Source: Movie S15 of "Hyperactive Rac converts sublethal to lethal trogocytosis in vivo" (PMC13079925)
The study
Drosophila egg chambers contain germline cells (nurse cells and an oocyte) surrounded by somatic follicle cells. Border cells are a small group of migratory follicle cells that arise at the anterior end. The authors express constitutively active Rac (RacG12V) in border cells and use live and fixed imaging to study how border cells, other follicle cells and germline cells behave.

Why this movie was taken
It follows acidic compartments in egg chambers of genotype slboGal4;UAS-RacG12V; a separate movie shows the UAS-LacZ control. Green is slbo4X-PH-EGFP, marking border cell membranes. Blue is Ubi-Histone-RFP, marking nuclei. Magenta is LysoTracker Deep Red, a dye that fluoresces in acidic compartments. Single panel; each frame is a maximum z-projection, taken every 3 min, with a printed clock running from 0 to 177 min (60 frames). Scale bar 20 µm. The individual cells and the exact stage are not labelled in the frames.

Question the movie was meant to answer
Where is LysoTracker signal found in border cells, other follicle cells and germline cells when border cells express RacG12V, and does its distribution, or the appearance of the nuclei, change over time?

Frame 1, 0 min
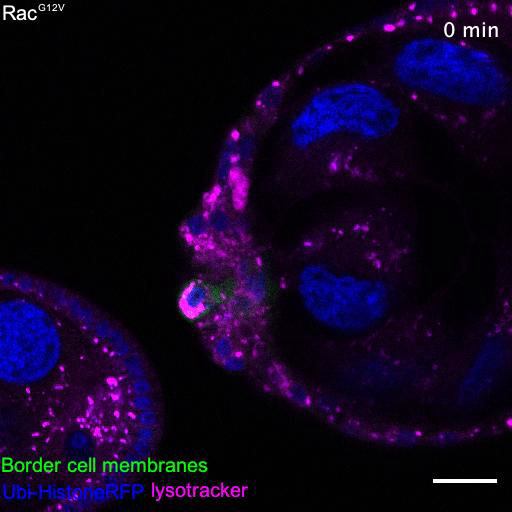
A Drosophila egg chamber houses large polyploid nurse cells, which feed the oocyte, inside a sheet of small somatic follicle cells. Normally, border cells leave the anterior epithelium and migrate as a cluster between the nurse cells to the oocyte, using cycles of Rac activity to extend and retract actin-rich protrusions. RacG12V stays GTP-bound, so border cells cannot switch that signal off. Rac also drives the actin remodelling of phagocytosis, so the experiment asks whether border cells with Rac locked on change how they and their neighbours handle cell material. LysoTracker reports the acidic endpoint, lysosomes and phagolysosomes.

At the start, acidic compartments are already concentrated in the thickened anterior tip, about 30 µm deep, as dense puncta, larger bodies and diffuse signal among small somatic nuclei. One PH-EGFP-outlined cell at the outer edge is filled with acidic signal around a histone-positive body; this could be its own nucleus in an acidifying, perhaps dying cell, or engulfed nuclear material. Fainter PH-EGFP runs from this cell through the tip to its germline-facing side, so border cells probably span the thickened layer. Lateral follicle cells carry scattered puncta, and nurse cells only small clusters, so the germline is not broadly acidified. Two anterior nurse nuclei are indented, unlike the round one in the neighbouring, probably younger chamber, but one frame cannot tell whether they are collapsing.

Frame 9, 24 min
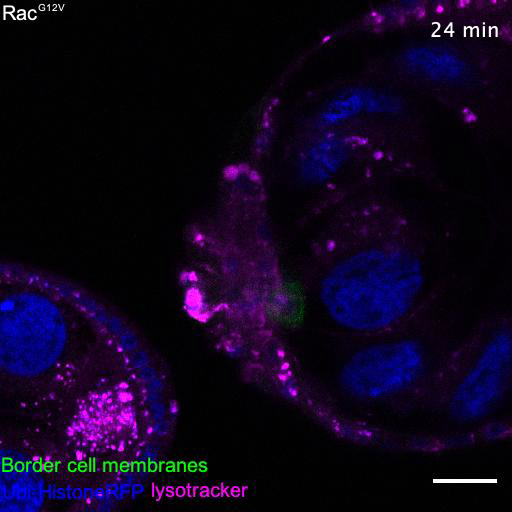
PH-EGFP-positive border cell membrane now forms a rounded bulge on the inner face of the anterior tip, pressing toward the nearest nurse cell rather than travelling between nurse cells. From about 12 min it encloses or overlies an acidic body, possibly a phagolysosome, though no uptake is visible. In the outermost acidic cell, LysoTracker closes over the histone-positive body within about 12 min, and by 24 min little histone remains distinct. Degradation would fit, but so would the nucleus leaving the imaged depth.

Elsewhere in the tip, many puncta give way to diffuse signal, most clearly between 21 and 24 min. Lysosomal leakage or broad acidification could do this, but the depth is drifting: other nurse nuclei appear and the upper one splits into two patches. The lower nucleus now looks smooth and full, so its earlier indentation is weak evidence for collapse. Nurse cell cytoplasm still holds only discrete acidic clusters.

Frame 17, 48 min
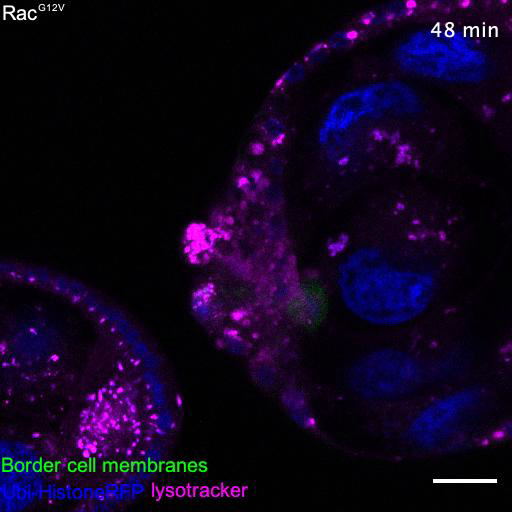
Acidic compartments are still concentrated in the anterior follicle cells, mostly as vesicles. In the outermost acidic cell, the histone-positive body is distinct again from about 33 min, with LysoTracker puncta capping one side, so its earlier loss was probably a change of depth, not degradation. Puncta also return among the diffuse signal in the tip, which weakens leakage. A neighbouring outer cell gathers acidic vesicles from about 36 min, but its jump into a dense mass between 45 and 48 min coincides with another depth shift, as the younger chamber's nurse nucleus fades.

The PH-EGFP-positive bulge stays attached to the tip, showing no clear migration despite locked-on Rac. Nurse cell acidic clusters look coarser, and some overlap histone signal; lysosomes holding nuclear material or stacked depths could explain this. The upper nurse nucleus is a crescent and the lower one is notched again, so their shape may depend on the plane. The younger chamber's dense acidic granules are probably in its oocyte, so acidic germline compartments need not mean death.

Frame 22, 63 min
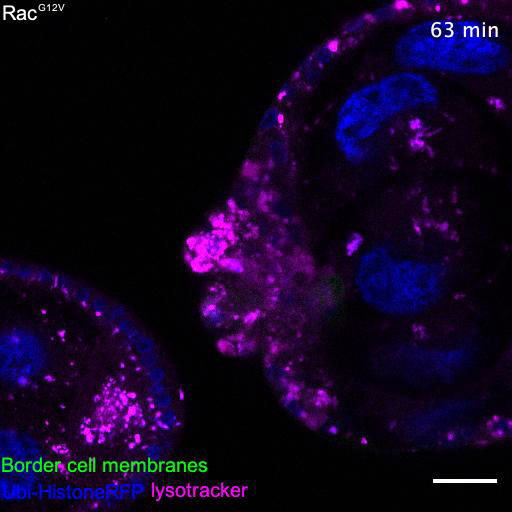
Follicle cells at the anterior tip keep a heavy load of acidic vesicles, and the load now appears to span more cells. The outer cell's dense vesicle mass persists throughout, so it is not a passing artefact. Its extension into the neighbouring tip, mainly between 57 and 60 min, is less certain because the depth shifts again: the younger chamber's nurse nucleus returns as the older chamber's lower nuclei fade. Histone signal appears within this mass at 60-63 min, which could be the cell's own nucleus among crowded lysosomes or nuclear material being digested. Flank follicle cells below the tip also show more vesicles.

The PH-EGFP-positive bulge dims and shrinks after 54 min but stays at the tip, so it is probably leaving the imaged depth rather than migrating. Beside the lower nurse nucleus, one compact body keeps both LysoTracker and histone signal, making a lysosome holding nuclear material more plausible than chance overlap. The upper nurse nucleus stays crescent-shaped through the shift, so its indentation is probably real; no breakdown is visible.

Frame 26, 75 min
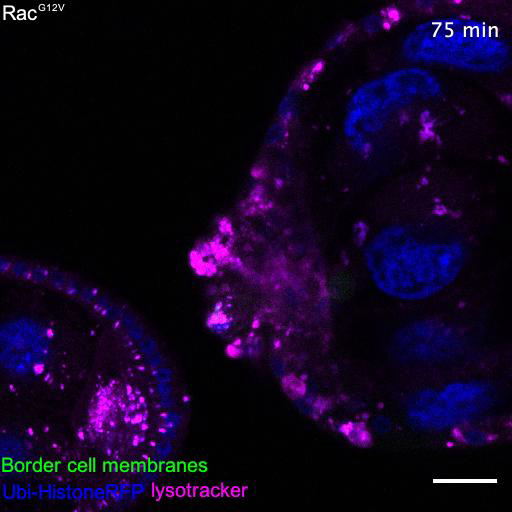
The follicle cells flanking the tip are gathering acidic material into larger compartments. Below the tip, a loose group of vesicles gives way to a dense mass at 66 min, then to a rounded body about 8 µm across at 69-72 min, before looking irregular again at 75 min. Lysosome fusion or a maturing phagolysosome could produce this, as could a whole acidified cell passing through the plane; no engulfment is visible.

In the inner tip, puncta again give way to diffuse signal, while lower nurse nuclei come into view, so a depth shift remains likely. This signal stops sharply at the nurse cell border, where faint PH-EGFP stays put: germline cytoplasm keeps only discrete acidic clusters.

The lower nurse nucleus stays concave as its chromatin sharpens, so its indentation is probably real after all, though neither indented nucleus is fragmenting. The nearby LysoTracker- and histone-positive body persists but becomes weaker and more ring-like, through partial digestion or a different optical section.

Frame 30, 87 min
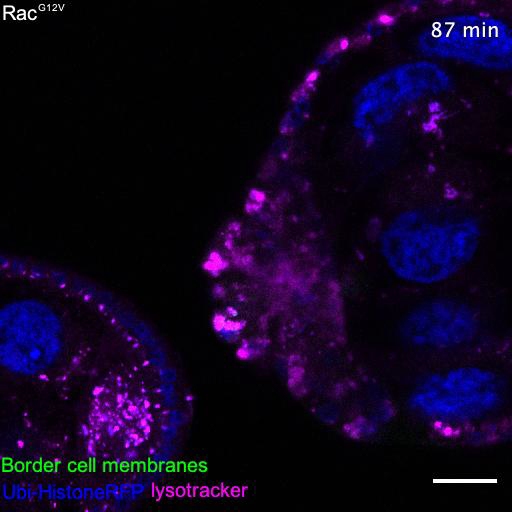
Follicle cells around the tip keep their acidic load, but its packing changes. Neither large acidic body on the lower flank lasts. The one nearer the tip gives way to separate vesicles by 81-84 min and an elongated group at 87 min. The farther one, which had rounded up at 69-72 min, is hollow with histone signal inside by 81 min and then only vesicles beside a histone-positive area, so it was probably lysosomes crowded around a follicle cell nucleus rather than one fused lysosome or a maturing phagolysosome. The outer tip mass also shrinks from a hollow cluster to a compact one, though continuing depth drift, seen as the younger chamber's nurse nucleus sharpens, could explain this.

In the outermost acidic cell, LysoTracker still caps one side of the histone-positive body, which persists undigested. The inner tip stays diffusely acidic throughout, so this is more than a brief optical effect, and it still stops at the germline border.

Nurse nuclei remain intact, with the upper one still crescent-shaped. The double-positive body beside the lower nucleus fades, by digestion or by leaving the imaged depth.

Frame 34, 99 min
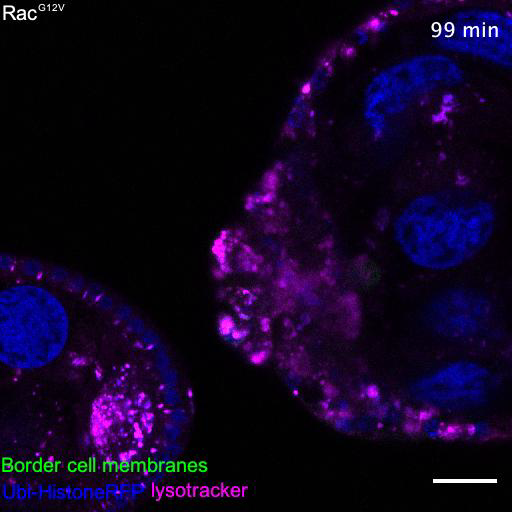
Follicle cells on the flank below the tip show the largest change, with more and larger acidic compartments. One bright body at 90 min is joined by several by 96 min, mostly on the germline-facing side of small follicle nuclei. In other ovaries, follicle cells acidify and clear dying nurse cells, so this load might include germline material, but no uptake is visible. By 99 min smaller vesicles dominate. Given such rapid turnover, and as the younger chamber's nurse nucleus enlarges and rounds up, passage through the imaged depth explains at least part of this.

At the outer tip, the compact mass opens again into clustered vesicles, supporting crowded lysosomes over one large phagolysosome. Along the germline border, the diffuse acidic band shortens into a discrete, rounded patch. PH-EGFP stays nearby as a faint, slightly clearer patch, still without migration.

The nearest nurse nucleus keeps its notch and the upper its crescent, with chromatin texture intact. The lowest nucleus narrows and dims, but this may be a change of section rather than condensation.

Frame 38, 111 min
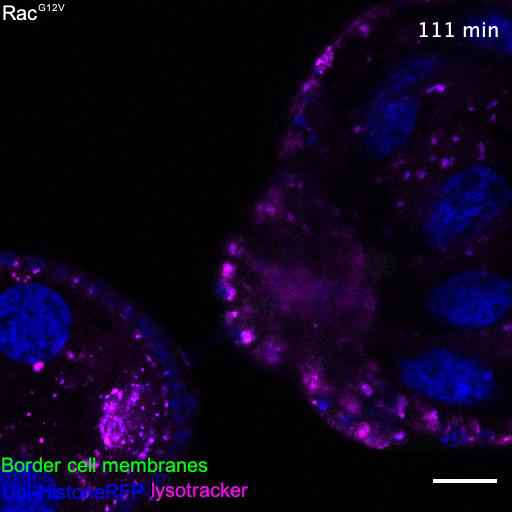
A broad interior region of the anterior tip, about 40 µm across, is now weakly and almost evenly acidic, rimmed by follicle cells whose lysosomes stay discrete. The change comes mainly between 108 and 111 min as nurse nuclei change outline together, so a new depth probably exposes it rather than sudden acidification. The distance from outer tip to inner edge stays near 50-55 µm across this shift, so the region was already there. At 105-108 min it still contained many small histone-positive patches, so a thickened mass of somatic cells or their remains is more likely than one degrading nurse cell, although its faint, smooth histone signal at 111 min leaves both open. Faint PH-EGFP remains at that inner edge.

In the flank follicle cells, acidic vesicles peak around 105 min. Among them, a compact histone-bright body, much smaller than neighbouring follicle nuclei, persists from 105 to 111 min; it may be a condensed nucleus or an engulfed fragment.

The body with both LysoTracker and histone beside the notched nurse nucleus is bright again at 105 min, so its earlier fading was a change of depth, not digestion. The lowest nurse nucleus is full again, so its earlier narrowing was sectioning, not condensation. The notched nucleus now looks oval, and the upper crescent fades, so their shapes remain poor evidence of collapse.

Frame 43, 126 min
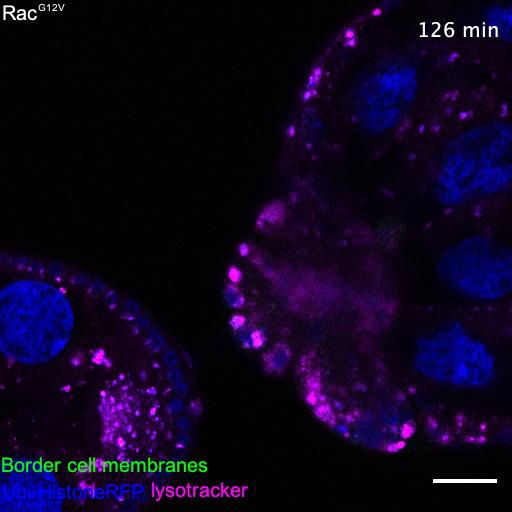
The diffusely acidic interior of the tip persists for all 15 min and thickens steadily: its inner edge moves from about 51 to 56 µm from the outer tip without an abrupt depth shift, so the compartment is lasting and is probably growing or being pushed into the germline. Its identity remains unresolved. Around it, follicle cells still keep their acid in discrete compartments. Two outer cells now show LysoTracker rimming a histone-positive body, which could be crowded lysosomes around the cell's own nucleus or an engulfed nucleus.

On the flank, the mixed vesicles and small nuclei give way to acidic clusters around a faint, diffuse histone-positive area about 15 µm across, clearest from 120 min. This may be a grazing section of a large nucleus, or chromatin losing its structure beside the acidic follicle cells; no uptake is visible.

The lowest nurse nucleus becomes more angular but keeps its textured chromatin and its sectional area, near 340 µm², so it is changing shape or orientation rather than shrinking. The upper one loses its thin arm as its main body grows in section. PH-EGFP shifts about 11 µm together with the nearby nurse nuclei, suggesting carriage by the tissue or drift rather than migration.

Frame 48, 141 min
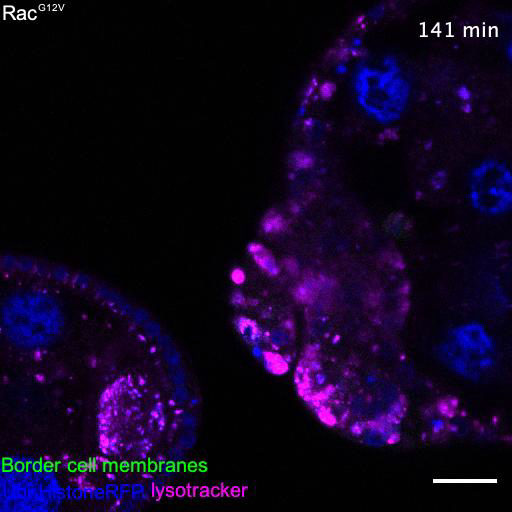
Two nurse cell nuclei now show a new chromatin arrangement: histone gathers along the nuclear edge and into clumps, leaving the interior dark. The upper nucleus rounds up by 132 min, shows a rim and bright clump at 135-138 min, and looks smaller and more ring-like at 141 min. Its neighbour follows a similar course. Chromatin margination early in nurse cell death would fit, but so would a deeper section around a large nucleolus. The rim precedes the abrupt shift at 141 min, when the younger chamber's nucleus also shrinks, so only the last shrinkage is clearly suspect. LysoTracker does not fill either nucleus, and nurse cytoplasm keeps discrete acidic clusters, but fewer than at 129 min.

The diffusely acidic interior survives that shift and has reached about 59 µm from the outer tip, supporting a genuine, deep compartment. It now contains many small histone-positive bodies, which fits a mass of somatic cells or nuclear fragments better than one nurse cell. Flank follicle cells still ring the diffuse histone area with acidic material, which looks denser at 141 min, consistent with but not proof of engulfed germline. PH-EGFP stays as a rounded patch overlapping faint LysoTracker at the compartment's inner edge, so the border cells there probably carry some acidic compartments without migrating.

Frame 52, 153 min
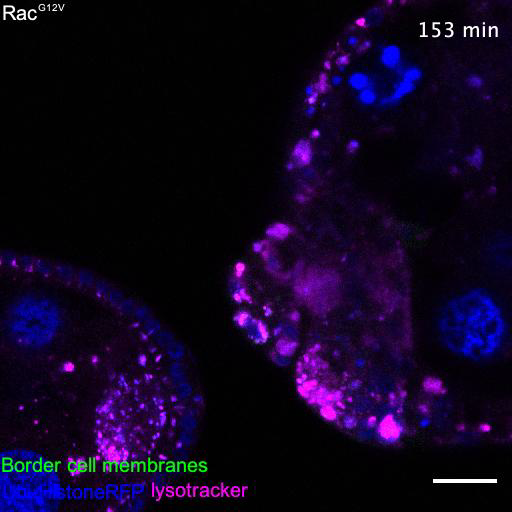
One nurse cell is now clearly dying. In its upper nucleus, chromatin forms a rim with clumps at 144 min, coarse condensed blocks at 147 min, then four or five smooth, very histone-bright balls around an empty centre at 150-153 min. A change of section cannot turn one textured nucleus into separate balls, so the 141 min rim was probably early condensation rather than a nucleolus. In other ovaries, nurse cell death in mid-oogenesis, which needs the caspase Dcp-1, condenses and fragments chromatin similarly [PMC5712531]. LysoTracker does not surround these balls, so collapse here precedes visible acidification of the nucleus. Instead, the discrete acidic clusters in the nearby nurse cytoplasm become sparse as the chromatin breaks up.

Death is not synchronous: the lower nurse nucleus stays large and reticulate, while the ring-like neighbour leaves the field by about 147 min, its fate unknown.

The diffusely acidic interior persists, its inner edge becoming straight, and small histone-positive bodies are scattered through it, so it still looks more like a thickened somatic mass, or debris, than a single nurse cell. On the flank, the diffuse histone area persists, and an acidic body about 10 µm across forms against it by 150-153 min from several smaller ones. Lysosomal fusion or digestion of nuclear material could explain this, but no uptake is visible. PH-EGFP becomes barely detectable without migration.

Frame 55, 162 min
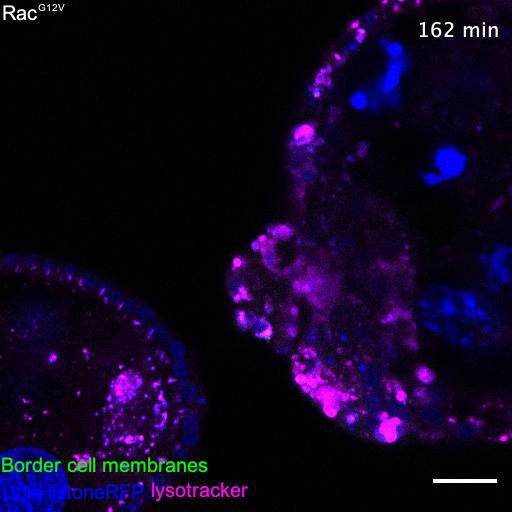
A second nurse cell nucleus now shows death-like chromatin collapse. Between the fragmented upper nucleus and the lower one, faint histone signal at 156 min becomes a very bright body about 10 µm across, with a small satellite, by 162 min. It probably condensed earlier and entered the imaged depth, since it emerges from a blur as the younger chamber's nurse nucleus fades. It lies nearly 20 µm from where the ring-like nucleus left the field near 147 min, while the upper nucleus stayed put, so it may well be another nurse cell.

In the upper nucleus, the separate balls give way to one ball and a smooth arc, through chromatin coalescence or a new section. The lower nucleus loses its even reticulum, becoming irregular and clumped by 162 min; early condensation is possible, but the depth shift leaves this open. LysoTracker surrounds none of these nuclei, so condensation still appears to precede nuclear acidification.

The diffusely acidic interior persists, with brighter patches along its inner edge beside the lower nucleus. Lysosomes remain crowded in the flank follicle cells, without visible uptake, while acidic clusters stay sparse in the nurse cytoplasm, so acidity is now even more clearly somatic. PH-EGFP disappears from view.

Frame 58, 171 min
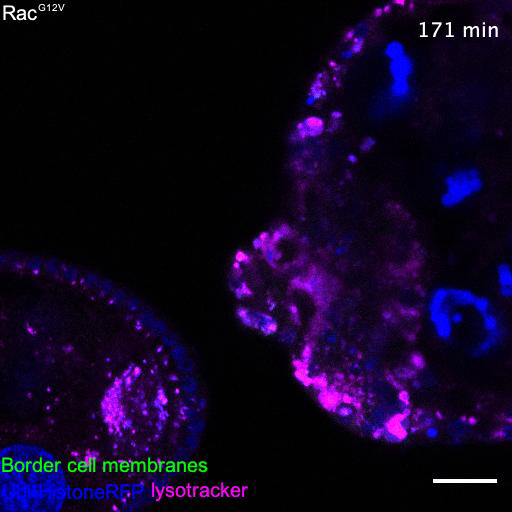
Nurse cell death now reaches the lower nucleus. Its clumped chromatin gathers along the nuclear edge by 168 min, then becomes a thick, smooth, very histone-bright arc around an empty centre, with one small ball inside, by 171 min. The clumping at 162 min was therefore probably early condensation, because the same nucleus passes step by step from clumps to a compact arc far brighter than its earlier chromatin, which sectioning alone would not produce. The steps resemble those in the upper nucleus roughly 25 min earlier, suggesting a shared death programme entered at different times. A fourth nucleus beside it also seems to condense from dim clumps into a bright body.

The second collapsed nucleus turns from a smooth ball into an irregular block, while the upper one shows only a short, fused rod as its detached ball fades, through remodelling or a changing section.

LysoTracker still surrounds none of these nuclei. Acidic material stays in the flank follicle cells and the diffuse anterior compartment, whereas the upper nurse cytoplasm has lost nearly all its acidic clusters. One nurse nucleus of the younger chamber has left the imaged depth, but the other, still in view, keeps its texture, which argues against general imaging damage, though older chambers may be more sensitive.

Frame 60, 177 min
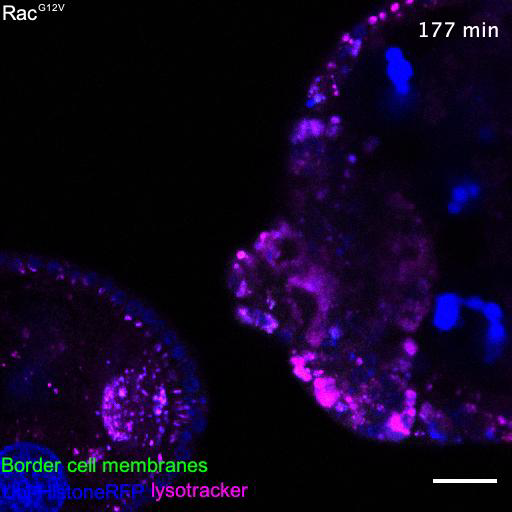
The dying nurse cells keep remodelling their chromatin. In the lower nucleus, the smooth arc beads by 174 min and draws into a thick block and a string of balls joined by a thin bridge by 177 min, while its inner ball disappears. The upper nucleus took a similar route from rim to balls, which supports a shared, staggered death programme. The second collapsed nucleus separates into about three small balls, but also dims, so it is partly leaving view; the fourth is lost by 174 min.

LysoTracker still surrounds none of these nuclei, and the upper nurse cytoplasm has almost no acidic clusters left. The diffusely acidic compartment, now about 65 µm from outer tip to inner edge, bulges slightly toward the lower nucleus without enclosing it. Flank follicle cells hold larger, rounder acidic bodies, and a small LysoTracker- and histone-positive body nearby persists from 174 min, possibly nuclear debris being digested.

Overall, acidity stays concentrated in and around the anterior follicle cells while nurse nuclei collapse. The one nurse nucleus of the younger chamber still in view stays intact. This movie alone cannot show that RacG12V border cells cause these deaths, and no engulfment was seen directly.

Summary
Nurse cells feed the oocyte inside a follicle cell layer, and border cells normally leave its anterior end to migrate between them. With Rac locked on, the faint PH-EGFP-marked border cells bulged inward at 24 min, then stayed on the inner edge of the anterior acidic mass, carried with the tissue, until they left view by 162 min. Anterior follicle cells carried a heavy load of acidic compartments from 0 min, dense at 63 min and spreading along the lower flank, with much turnover. The acidic anterior mass thickened from about 31 µm to 65 µm over the movie. Its diffusely acidic interior, clearest from 111 min, held many small histone-positive bodies, so merged or enlarged somatic cells, or debris, fit better than one degrading nurse cell.

Nurse nuclei kept textured chromatin until about 130 min, then collapsed one by one. The upper nucleus formed a chromatin rim by 135 min and bright balls by 150-153 min; a second appeared condensed by 162 min, and the lower one collapsed at 168-171 min and beaded by 177 min. This looks like a shared, staggered death programme. As it ran, upper nurse cytoplasm lost nearly all its acidic clusters. Depth drift limits comparison of vesicle loads.

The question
The movie answers this partly. Acidic compartments are concentrated in anterior follicle cells at all times (0, 63, 153 and 177 min), while nurse cytoplasm holds only small clusters, which become sparse after about 141 min. The diffusely acidic interior is probably somatic, but its identity is unresolved. Border cells are poorly resolved: one PH-EGFP-outlined cell is filled with acidic signal at 0 min, and the later bulge overlaps only weak signal. Acidity broadens around the tip and flank, though drift contributes. Nuclear change is clear: intact at 111 min, fragmented at 153 and 177 min, without LysoTracker surrounding the collapsing nuclei. Engulfment is not seen. In the separate LacZ movie, the border cell cluster carries acidic puncta and closes its distance to the oocyte from about 80 to 36 µm, the anterior follicle layer is thin with few puncta, and nurse nuclei stay intact for 177 min. This fits a RacG12V effect, but it is one chamber of each genotype and perhaps not the same stage.

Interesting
1. The lower nurse nucleus followed the upper one's path from rim to balls about 25 min later. A death signal might spread between nurse cells, perhaps through their ring canals, or each cell might cross a threshold independently. The delay is well supported; spread is a guess here, although in a companion RacG12V movie with nuclear GFP the nuclear barrier fails first beside the oocyte and then in more anterior nurse cells. A live caspase reporter with ring canals marked would show whether order follows connections.

2. The anterior acidic mass thickened well before any nurse nucleus collapsed: about 31 µm at 0 min, 46 µm at 48 min, 51 µm at 111 min and 65 µm at 177 min. Follicle cells may be enlarging into the germline, as they do when they engulf germline dying from starvation [PMC5712531], or the interior may be swelling. Another RacG12V chamber, filmed without LysoTracker, also has a thick, knobbly anterior cap before chromatin condenses. I am fairly sure of the widening, though drift affects single steps. Full z-stacks with germline and follicle membranes labelled would identify the tissue.

3. Small, histone-bright bodies lie among acidic vesicles in follicle cells, clearly at 111 and 153 min. They could be engulfed nurse chromatin or dying follicle nuclei. I am confident they exist, not of their origin. Germline-only tagged histone, with and without follicle-specific Draper knockdown, would distinguish these.

